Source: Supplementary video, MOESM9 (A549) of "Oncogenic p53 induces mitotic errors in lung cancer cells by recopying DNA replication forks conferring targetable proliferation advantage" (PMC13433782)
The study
The authors ask how gain-of-function mutant p53 affects DNA replication and cell division in human lung cancer cells. They film lines with mutant p53 (H1048, H1975), the same lines depleted of p53, and lines with wild-type p53 (H460, A549).

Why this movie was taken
It is the A549 member of that set. These cultured cells carry wild-type p53; no drug treatment is mentioned. They stably express GFP-tagged histone H2B (green), which labels chromatin so that nuclei and chromosomes can be followed through division. Left panel: green channel alone, labelled A549. Right panel: the same field with green over what appears to be a transmitted-light image (grey). White arrowheads are drawn on the left panel; their meaning in the movie is not stated. Spinning disc confocal microscope. The figure legend gives 5 min per image, the methods 3 min for segregation imaging, so the interval is uncertain. No clock or scale bar is visible in the frames shown.

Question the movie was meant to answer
How do A549 cells enter, go through and leave mitosis, and what do their chromosomes and daughter nuclei look like?

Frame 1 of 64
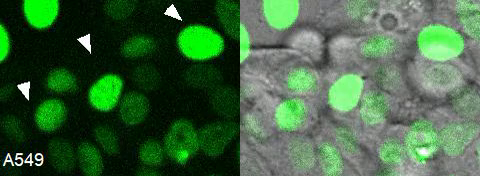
These A549 cells form a crowded layer of human lung cancer cells. H2B-GFP sits in their nucleosomes, so its signal shows where the DNA is and how tightly it is packed. In a normal division, duplicated chromosomes condense, the nuclear envelope breaks down and the spindle aligns the chromosomes at the cell equator. The spindle checkpoint delays anaphase until kinetochores are attached; cohesin is then cleaved, sister chromatids part and two nuclei reform. Wild-type p53 is not part of that machinery, but in other work it restrains cells after DNA damage or faulty or prolonged mitosis. This line therefore serves as a comparison for the mutant-p53 cells: do its chromosomes align and separate cleanly, leaving two intact daughter nuclei?

At this moment most cells are in interphase. Their chromatin fills smooth oval nuclei, with no clear metaphase plate or separating chromosome sets. The large brightness differences between nuclei probably reflect unequal H2B-GFP expression and focal height more than condensation, since even the brightest keep a broad interphase outline. The three arrowheads point toward such nuclei, perhaps cells about to divide. One dimmer nucleus has a hollow-looking centre and a compact bright spot at its edge; this could be a chromatin fragment, debris or an overlapping dying cell, and one frame cannot decide.

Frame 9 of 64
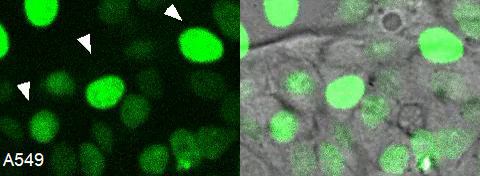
The cells are still in interphase. All three arrowed nuclei keep broad, smooth outlines, with no chromosome threads, metaphase plate or loss of the nuclear border, so any approach to mitosis is not yet visible in the chromatin. The central bright nucleus turns its long axis gradually, and its left neighbour drifts a short way. This is probably cytoskeletal pulling on nuclei in a motile, crowded layer.

The clearest change is in cell shape. Two domed cell margins flatten into a nearly continuous border, and a rounded cell beside the right arrowed nucleus spreads out. They may be re-adhering after an earlier division, but ordinary edge movement would look similar, and no division was seen.

The nucleus with the compact spot loses its hollow look, perhaps by shifting in focus. The spot stays at its edge and is strongly refractile in transmitted light, which favours debris or a dying-cell remnant over a simple chromatin fragment.

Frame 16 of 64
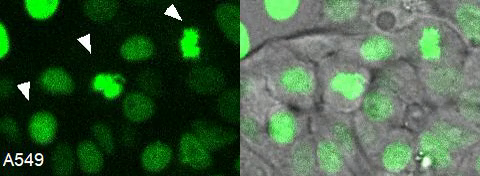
Two of the three arrowed cells have entered mitosis, supporting the guess that the arrowheads mark dividing cells. The right cell leads: its smooth nucleus shows small dark gaps, then abruptly becomes a ragged chromosome mass, implying that the nuclear envelope has broken down. One frame later the chromosomes surround a clear hole, probably space occupied by spindle microtubules, and by the next they form a compact bar, a metaphase-like plate seen edge-on. Envelope loss to plate thus takes about two or three frames, roughly 6–15 min given the uncertain interval. This suggests efficient capture and congression by kinetochores and motors, although one focal plane could miss a stray chromosome.

The central cell follows about one frame behind. It has rounded up, and its chromosomes form a lobed clump with a fainter loop at one side, consistent with prometaphase and incomplete alignment. The left arrowed cell remains in interphase. The compact bright spot fades while its refractile body persists, further favouring debris.

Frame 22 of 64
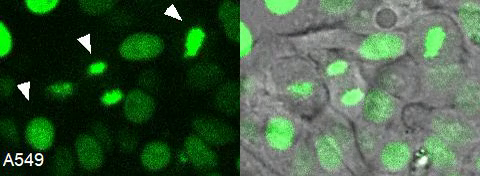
The central arrowed cell completes alignment and enters anaphase. Its clump and side loop resolve into a plate within one frame. The plate lasts about four frames, thickens, then gives way to two compact, well-separated chromosome sets in an elongating cell. This abrupt split implies checkpoint release and cohesin cleavage; spindle forces then carry the sets apart. I see no bridge or lagging chromosome between them, though one focal plane and a 3–5 min interval could miss one.

The right arrowed cell formed its plate first yet still holds it, only tilting slightly. It may still be waiting on a kinetochore attachment, but at roughly 18–30 min this could also be ordinary variation.

The dimmer neighbour left of the central cell, which has no arrowhead of its own, also enters mitosis. Its nucleus broadens, becomes a chromosome ring, then clumps into a short bar. The arrowheads therefore do not mark every dividing cell. The left arrowed nucleus remains in interphase.

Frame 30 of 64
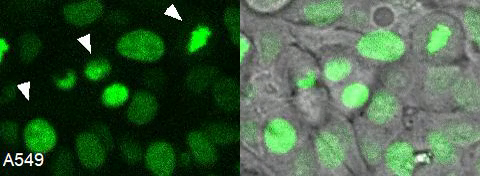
The central arrowed cell leaves mitosis and rebuilds two nuclei. Its compact chromosome sets swell into smooth, rounder, separate bodies, as expected when mitotic kinases fall, chromatin decondenses and envelopes reform. The upper daughter dims and then returns, probably a tilt out of focus rather than DNA loss. I see no bridge or micronucleus in this plane.

The right arrowed cell stays rounded around a ragged-edged plate, now for about 14 frames (42–70 min), against about four in the central cell. This strengthens the idea that its spindle checkpoint remains active, perhaps over one poorly attached kinetochore, though the cause is not visible.

The left neighbour divides after about six frames as a plate. A compact chromosome set appears in one half of the cell, and one frame later a cleft splits the cell into two rounded bodies, as expected of anaphase and furrowing. Only one body shows H2B-GFP, so the sister set is probably out of focus; its inheritance cannot be checked.

Two very bright cells at the borders of the view also enter mitosis. In one, the nucleus turns ragged with a separate chromosome piece beside it, then the cell rounds into a dome as its chromosomes leave view. In the other the smooth nucleus breaks into coarse clumps. The left arrowed nucleus remains in interphase.

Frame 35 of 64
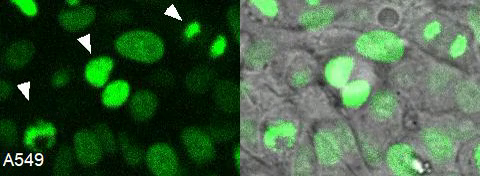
The right arrowed cell finally enters anaphase. Its plate turns by roughly 45° after forming but persists until the last step, about 18 frames (54–90 min), then splits within one frame into two compact, separate chromosome sets. This fits a checkpoint that stayed active and was then satisfied, letting APC/C trigger cohesin cleavage, rather than slippage without segregation. I see no bridge or lagging chromosome in this plane; the sets' slight size difference could be tilt.

The left arrowed cell now enters mitosis. Its smooth nucleus becomes mottled, then within one frame a ragged, broken chromosome ring, implying envelope breakdown and prometaphase. All three arrowheads therefore mark dividing cells.

The central cell's daughter nuclei enlarge and draw close, their facing sides flattening, probably as chromatin decondenses and the daughters re-spread. They remain distinct.

The left neighbour's curved mass becomes a small, dim nucleus without fragmenting, as a reforming daughter would; its sister is still not identifiable. The bright cell that domed up at the upper border shrinks to a smaller round body holding compact chromatin, then flattens around a smooth, elongating nucleus. This is probably mitotic exit, with its anaphase out of view. A rounded cell margin replaces the ragged nucleus at the left border, which supports mitotic entry there, but its division cannot be followed.

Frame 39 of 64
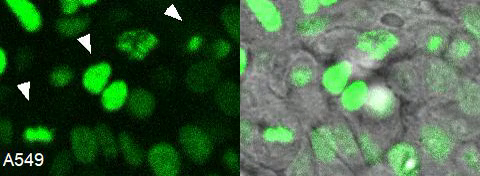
The left arrowed cell completes chromosome alignment quickly. Its broken ring becomes a four-cornered clump in one frame and a compact plate in the next, so kinetochores and motors have gathered nearly all the visible chromosomes within about 6–10 min. It still holds that plate two frames later, too early to call a delay.

The right arrowed cell passes through telophase. Its chromosome sets round up and dim, one now broader and fainter, and each lies within its own rounded cell outline. This fits chromatin decondensation and cytokinesis after the long metaphase. Their alternating brightness suggests tilt or focus rather than unequal DNA, and I see no bridge or micronucleus in this plane.

The large nucleus above the central daughters, which has no arrowhead of its own, enters mitosis: it becomes mottled, then loses its smooth border and shows coarse chromosome clumps, implying envelope breakdown. The central daughters remain two intact nuclei, with a narrow gap opening between them. The pale refractile body beside the lower one brings no matching H2B-GFP change, so it is probably overlying material or a rounded cell margin.

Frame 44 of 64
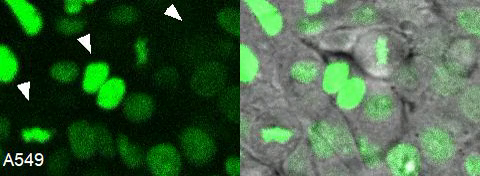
The unarrowed cell above the central daughters aligns its chromosomes quickly. Its coarse clumps gather into a thick mass in one frame, a curved bar in the next, and then a narrowing plate. Kinetochore capture and congression thus take about two frames (6–10 min) as the cell rounds up. No chromosome sits clearly off the plate in this plane.

The left arrowed cell still holds its plate, now for about seven frames (21–35 min). Only the edges become more uneven, and no sister sets separate. That already exceeds the central cell's four frames but is far short of the right cell's 18, so A549 metaphase length varies widely here despite similarly fast alignment.

The right cell's daughters lose nearly all visible signal within two frames while rounded outlines remain, probably mostly a focus shift, so their nuclei can no longer be judged. The central daughters press together again but stay two smooth nuclei. The left neighbour's nucleus enlarges, further supporting a reforming daughter. The refractile body recedes, leaving an intact interphase nucleus, consistent with overlying material.

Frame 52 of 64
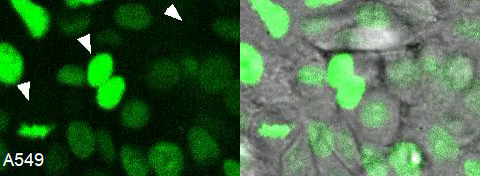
The unarrowed cell above the central daughters satisfies its checkpoint and divides. Its plate persists two more frames, then within one frame gives way to two separate, faint chromosome sets. A cleft next divides the rounded cell and its domed outline flattens, consistent with actomyosin furrowing and re-spreading. Its plate lasted about five or six frames (15–30 min), close to the central cell's. The sets fade too early and too completely for decondensation alone, so they have probably left the focal plane; bridges or lagging chromosomes cannot be excluded. A small, dim nucleus appearing to the right may be a daughter, but I cannot trace it.

The left arrowed cell remains in metaphase for about 15 frames (45–75 min), approaching the right cell's delay. Its plate keeps nearly the same length and thickness, so congression is not falling apart. A faint chromatin strand juts from one end of the plate in several frames and not from the other. It could be a chromosome arm, or a chromosome held imperfectly in the plate, which would suit continued checkpoint signalling; kinetochores are not labelled, so this is a guess. The central daughter nuclei press together, still notched between them, without evidence of fusion.

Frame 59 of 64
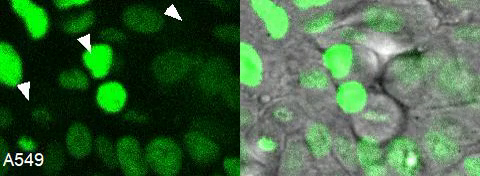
The left arrowed cell finally satisfies its checkpoint and divides. The faint strand at one end of its plate is still seen at first, then shortens to a stub; the plate tilts, thickens and stays single until about 20 frames after forming (60–100 min), then splits within one frame into two separate sets. As in the right cell, a long metaphase ends in abrupt sister separation, consistent with APC/C activation rather than slippage. Whether the strand's loss released the checkpoint cannot be told, since the plate tilts at the same time. The far set is fainter and then looks ring-like, probably from tilt and focus. I see no bridge or lagging chromosome in this plane, but unequal DNA content cannot be judged.

The dim, unarrowed cell beside the lower central daughter enters mitosis. In an already rounded cell its nucleus shrinks in this plane, then shows two unequal chromosome pieces, which join within one or two frames into a bar across the cell. This implies rapid congression of a ring or clump cut by the focal plane to a metaphase-like plate.

The central daughter nuclei separate cleanly, ruling out fusion. One becomes round and the other wedge-shaped, tapering toward its sister. Crowding or cytoskeletal pulling could cause this; no chromatin thread connects them.

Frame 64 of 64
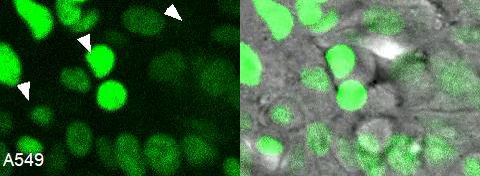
The dim, unarrowed cell below the central daughters goes through anaphase and cytokinesis. Its plate holds one more frame, then splits within one frame into two sets near opposite ends of the rounded cell. By the next frame a cleft separates two smaller rounded cells, consistent with an actomyosin ring closing quickly behind the chromosomes. Its plate lasted only about four frames. Both sets then fade or overlap a neighbouring nucleus, so its daughter nuclei cannot be judged.

The left arrowed cell rebuilds two nuclei despite its long metaphase. Its ring-like set fills into a smooth nucleus while the sister enlarges into an oval, as chromatin decondenses. The ring was therefore perhaps a normal end-on chromosome disc, not only a focus effect. The two nuclei end with similar areas but one stays fainter, which could be focal height as easily as unequal DNA. I see no bridge or micronucleus in this plane.

The central daughters stay separate, nearly equal in size and H2B-GFP signal. The five divisions whose anaphase stayed in view each produced two sets, and a sixth, the left neighbour, showed only one; metaphase ranged from about four frames to about 20. This movie alone cannot tie that to p53.

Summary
These A549 cells divide asynchronously in a crowded layer. H2B-GFP shows their chromosomes condensing, gathering into a plate, separating and decondensing into daughter nuclei. The movie spans about 3–5 h, depending on whether the interval is 3 or 5 min.

The central and right arrowed cells enter mitosis by frame 16. The central cell holds its plate for about four frames (12–20 min), separates its sisters by frame 22 and has two smooth nuclei by frame 30. The right cell waits about 18 frames (54–90 min), until frame 35. The left cell enters then, waits about 20 frames (60–100 min), and divides before frame 59. Three unarrowed cells divide after plates of about four to six frames; one of them shows only one of its two sets. Two bright cells at the borders also enter mitosis, largely out of view.

Alignment usually takes two or three frames, so the variable step is between plate formation and anaphase. The spindle checkpoint probably sets this wait: once it is satisfied, APC/C triggers cohesin cleavage, and sisters separate within one or two frames.

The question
The movie answers the question partly. Entry, alignment and anaphase are clear: a ragged ring at frame 35, plates at frames 22 and 52, separated sets at frames 22 and 35. All five divisions whose anaphase stayed in view yield two sets, with no bridge or lagging chromosome detected.

Exit is clear only for the central cell (frames 30–64) and reasonably clear for the left (frame 64), each with two intact-looking nuclei. The other daughters fade or become untraceable. One focal plane, few cells and coarse, uncertain timing could hide small errors. Without mutant-p53 or p53-depleted cells here, nothing can be attributed to p53.

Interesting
Metaphase falls into short (four to six frames) and long (18–20 frames) waits despite similarly fast alignment. In the study's companion movie of H460, also wild-type for p53, three cells go from envelope breakdown to anaphase in five or six frames, like the short A549 divisions if the interval is the same. In the left cell a faint strand juts from one plate end in several frames and shrinks shortly before anaphase, so an imperfectly held chromosome is one possible cause; replication stress or light damage are others. Imaging Mad1 or Mad2 at kinetochores, inhibiting Mps1 and varying light dose would test this. H2B-GFP brightness does not obviously explain it, since the two brightest arrowed cells differ.

The two long-metaphase cells still divide into two sets, after about 21 and 23 frames from envelope breakdown to anaphase (63–105 and 69–115 min). In RPE1 cells, daughters of mitoses over about 90 min arrest through 53BP1, USP28 and p53, and A549 cells also raise p53 through USP28 when PLK4 inhibition disturbs mitosis [PMC12689633]. These two cells thus lie near that limit, on either side depending on the true interval. Whether their daughters arrest is a guess, because follow-up is short. Tracking them for days with a p21 reporter, with and without p53, would test it.

The central daughters repeatedly press together and part, and one becomes wedge-shaped. This is clearly seen; a persistent midbody, crowding or cytoskeletal pulling could cause it. Membrane and tubulin labels in z-stacks, lower density and myosin inhibition after cytokinesis would distinguish these.

